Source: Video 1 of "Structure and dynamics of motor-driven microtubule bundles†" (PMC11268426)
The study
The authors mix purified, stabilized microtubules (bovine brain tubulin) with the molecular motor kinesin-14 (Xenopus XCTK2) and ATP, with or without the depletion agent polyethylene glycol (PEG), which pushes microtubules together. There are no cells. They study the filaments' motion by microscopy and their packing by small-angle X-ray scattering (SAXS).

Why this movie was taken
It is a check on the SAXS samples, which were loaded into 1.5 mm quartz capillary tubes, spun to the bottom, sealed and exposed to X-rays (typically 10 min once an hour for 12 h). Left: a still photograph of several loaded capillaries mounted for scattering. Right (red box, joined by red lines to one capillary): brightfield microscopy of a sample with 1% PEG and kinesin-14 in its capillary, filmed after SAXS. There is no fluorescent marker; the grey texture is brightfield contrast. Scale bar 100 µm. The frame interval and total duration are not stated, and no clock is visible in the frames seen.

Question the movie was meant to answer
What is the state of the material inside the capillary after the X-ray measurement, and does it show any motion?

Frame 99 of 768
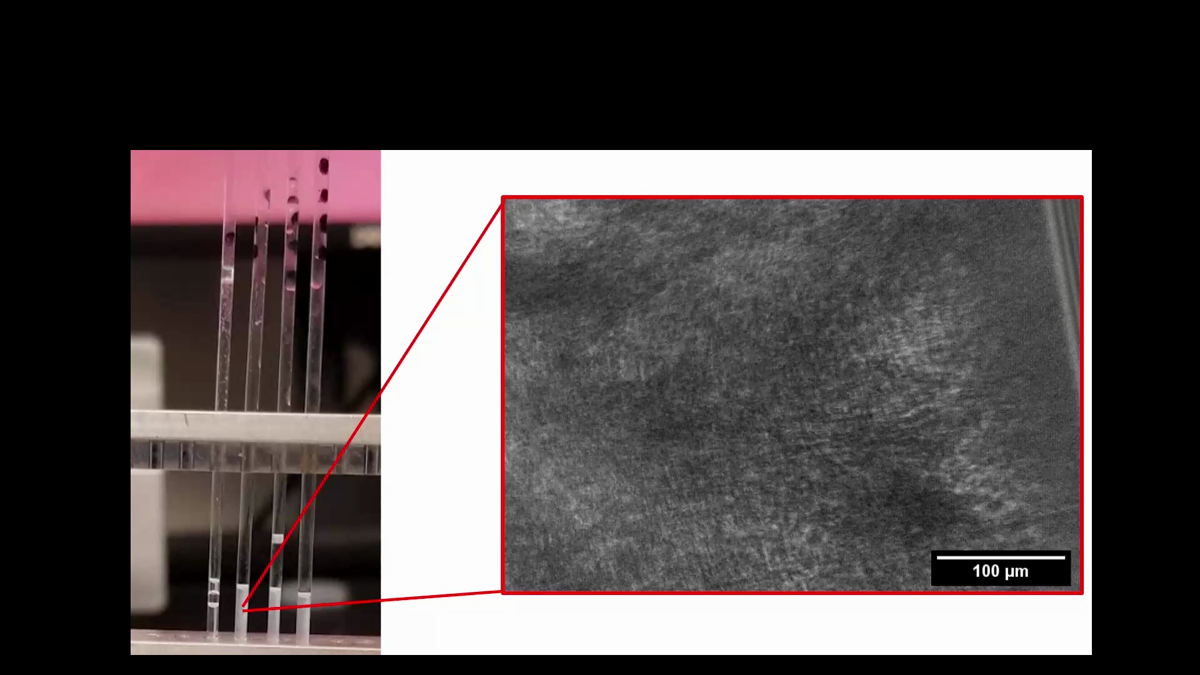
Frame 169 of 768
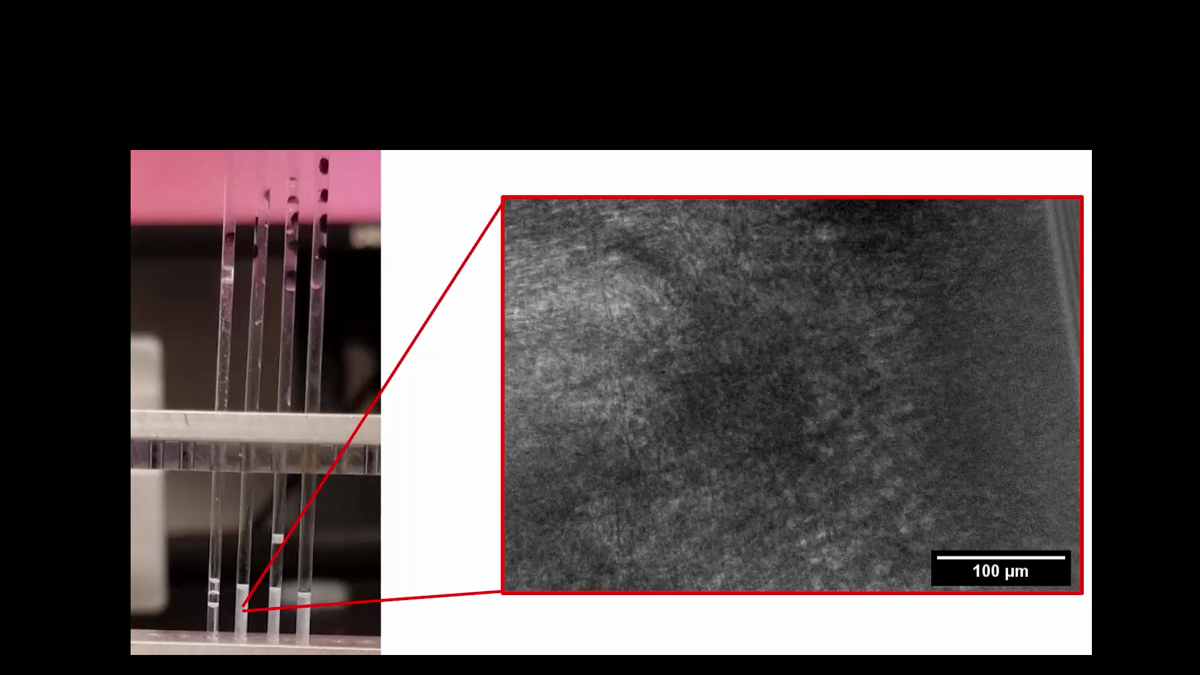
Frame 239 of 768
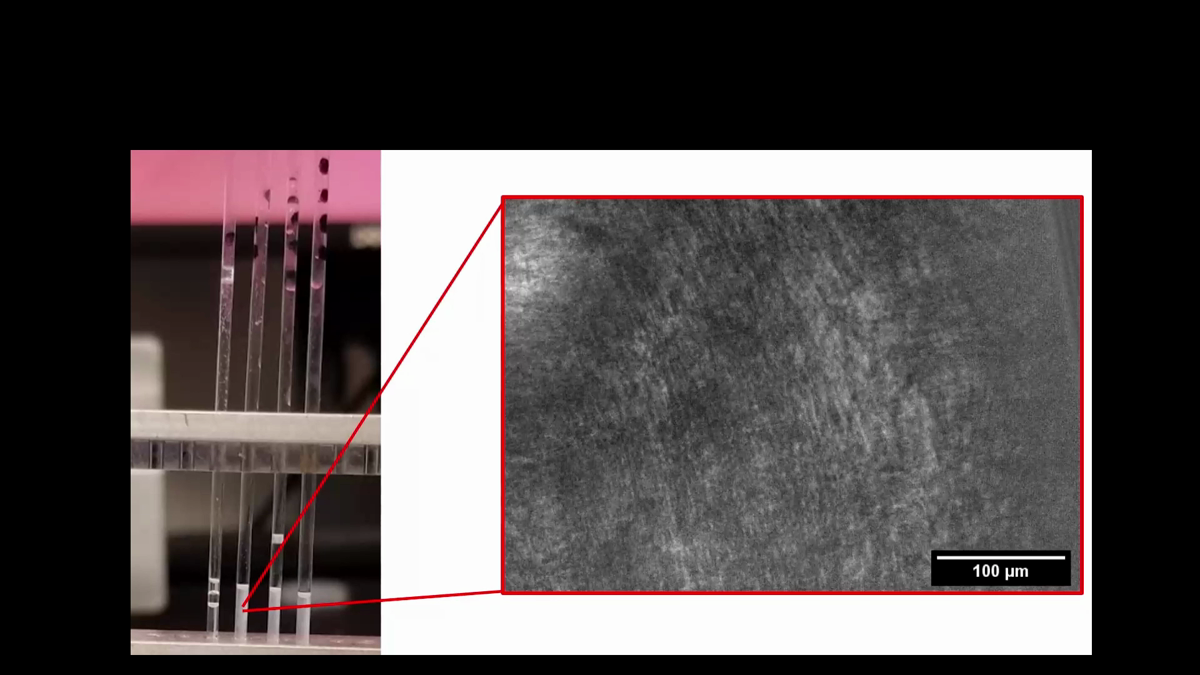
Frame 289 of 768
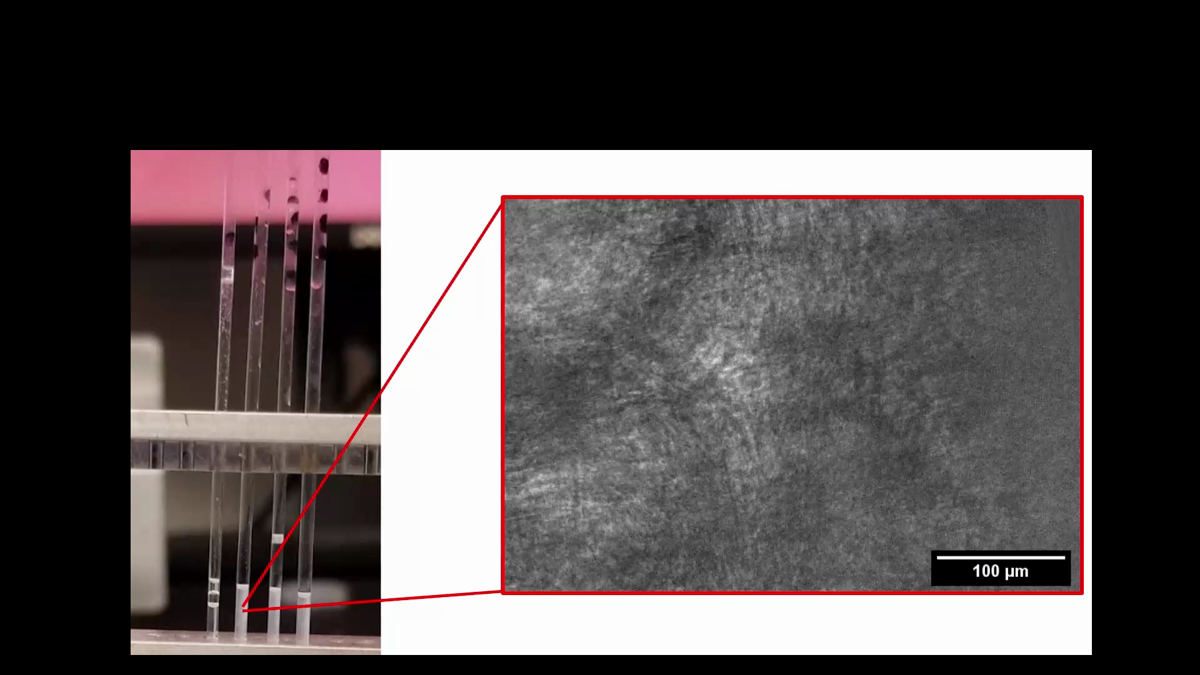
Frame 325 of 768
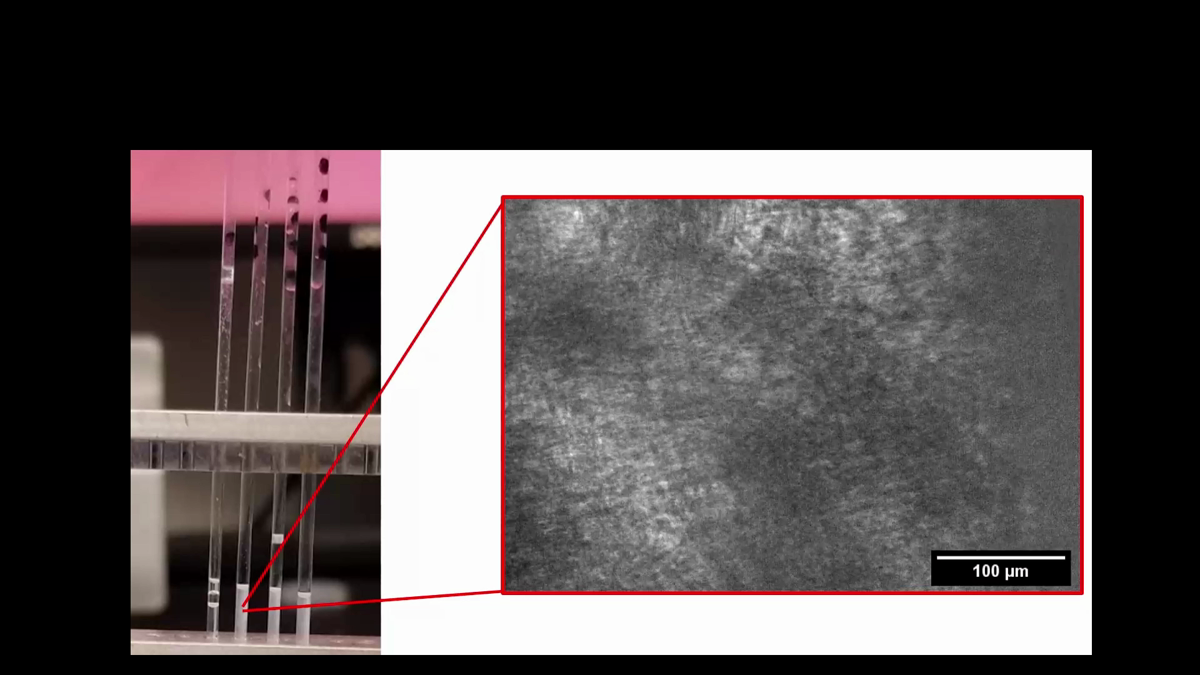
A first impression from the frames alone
Arched bundles wrap a dark core and travel with their convex side leading, like a comet-shaped +1/2 defect in an extensile nematic. Seen: at about 197-219 crosswise bundles curve over into lengthwise ones around a dark spot. At 546-551 a smooth arch bulging toward the wall again wraps a dark patch. Both times the surrounding material moves at least partly toward the wall, the convex side of the arch. Established: in extensile active nematics +1/2 defects self-propel toward the head of the arch, and in contractile ones the opposite way. Inference: if these are disclinations (lines, in a thick sample), convex-first motion would mean kinesin-14 with PEG gives net extensile stress in bulk. That would be a mechanical reading of the sample needing no labels. Bulk carriage is the main rival, because the whole view also streams wallward.

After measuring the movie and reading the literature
Microtubule arches show a forward-pushing flow
In one unlabelled capillary of kinesin-14 and microtubules, comet-shaped folds in the bundle pattern are mostly carried by the bulk stream, but in 42 of 54 tracked folds the material at the core flowed slightly faster towards the fold's rounded end than the material beside it, the sign expected if the bundles push outwards along their length; whether the motors cause it was not tested.

The capillary is filled with bundle texture that streams and folds. The first reader saw two arches wrapping dark cores, moving convex-first, and asked if they were comet-shaped +1/2 defects of an extensile material, naming bulk carriage as the main rival.

What cannot be settled comes first. There is one sample, no ATP-free capillary, no clock, and a projection through a thick tube. Cores do not outrun the material next to them (54 tracks). Motor origin and true 3D disclinations are therefore untested.

The winding itself is seen. A structure-tensor director, checked on synthetic defects, finds far fewer windings than matched noise. Each arch holds a +1/2 core that can be followed: A over frames 201-215, B over 535-551. Two details were wrong. Arch A points and moves up the tube; only B goes wallward. Dark cores belong to these two arches, not to +1/2 cores in general.

Convex-first travel of two arches means little, because the stream carries them: core and local velocity correlate at about 0.8. The informative measure is flow at the core compared with its sides. It points head-ward in 42 of 54 tracks of three or more images and 125 of 185 of any length, with a mean excess of 0.52 px per raw frame against a stream of about 9.5. It is positive for heads in all four directions and exceeds every one of 500 position-matched permutations. It also appears when the stream runs against the head and when directors are computed without flow. Imposing uniform or unrelated sheared flows on the same textures returns no false jet. Averaged over their three legs, -1/2 defects show almost none (0.068, CI 0.002-0.128).

This is the pattern theory gives for extensile stress (PMC8791053; PMC6104062) and the opposite of contraction. The live rival is passive bundles bowed forward by an uneven flow. It gives the same sign, and flow tends to lead the folds in time, though not significantly in the moving frame. I give motors about 65% and this rival about 23%.

The source paper uses the movie only as an activity check and shows extensile bundles at 1% PEG by other means (Figs 1-3 and 5). The stress sign is thus no surprise. What is left as new is a label-free defect-flow reading in one bulk kinesin-14 sample. Human kinesin-14 with growing microtubules contracts instead (PMC9388136), which gives the sign some interest.

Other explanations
1. Bulk carriage alone (about 7%). Explains most of the travel of both named arches: core vs local flow r = 0.82-0.83, so their convex-first travel alone is uninformative. Does not explain a jet measured relative to the sides (42 of 54 tracks) or one found against the stream.

2. Passive bundles bowed convex-forward by a non-uniform flow, from convection or another depth (about 23%, not excluded). For: same sign of jet and of stretching; flow leads the fold in the lag test; jet 0.52 four raw frames before and 0.31 after (difference 0.21, CI -0.07 to 0.43); heads lean along the stream (2.3 px/raw frame). Against: the stream changes direction; authors state samples were checked active before and after SAXS. Deciding test: the same capillary without ATP; cannot be run here.

3. Overlapping layers in depth imitate windings (about 4% as the whole story). Angular spectra around A and B are single-peaked in some patches, broad or mixed in others, so open for each arch. Superposition alone should not align a jet with the head.

4. Tracking artefact (about 1%): uniform and sheared controls both near zero.

5. Net contractile stress predicts a tail-ward jet; measured sign is opposite.

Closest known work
Nearest, opened: PMC6104062 (Active nematics review): +1/2 defects move head-first in extensile microtubule-kinesin nematics, tail-first in contractile systems; -1/2 stresses nearly balanced. Same sign and same diagnostic; left as new here is only the case: kinesin-14, bulk capillary, label-free brightfield.

PMC8791053 (theory, opened): the +1/2 rides the flow it makes; flow vanishes at a -1/2 core; direction tells stress sign. Same pattern; 2D film.

PMC11268426 (source, opened): same sample; extensile at bundle scale, no defects or bulk flow field.

PMC10165807 (passages opened): 3D kinesin-cluster extensile fluid, bend instability by structure tensor; different motor.

PMC9835929 (passages opened): kinesin-4, extensile flows or contraction; no half-integer defect tracking in the passages returned.

PMC9388136 (passages opened): human kinesin-14 HSET alone contracts growing microtubules; opposite sign, different conditions.

PMC11135144 (abstract only): flow around defects in multilayer swarms agrees with 2D theory. PMC12247727 (abstract only): 3D disclinations in glioma appear as ±1/2 in sections.

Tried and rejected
Whole-frame correlation at longer lags: texture is lost by 2 raw frames. Head-first slip of cores past local material: no signal in 54 tracks. 'Dark core' as a mark of +1/2: rejected over 261 detections. 'Wallward' for arch A: rejected. Lag order as proof of motor driving: not obtained; Eulerian lags lean to flow first, material-frame difference not significant. The first -1/2 control used a meaningless angle and was replaced by a leg-averaged one. Defect test in other movies: impossible.

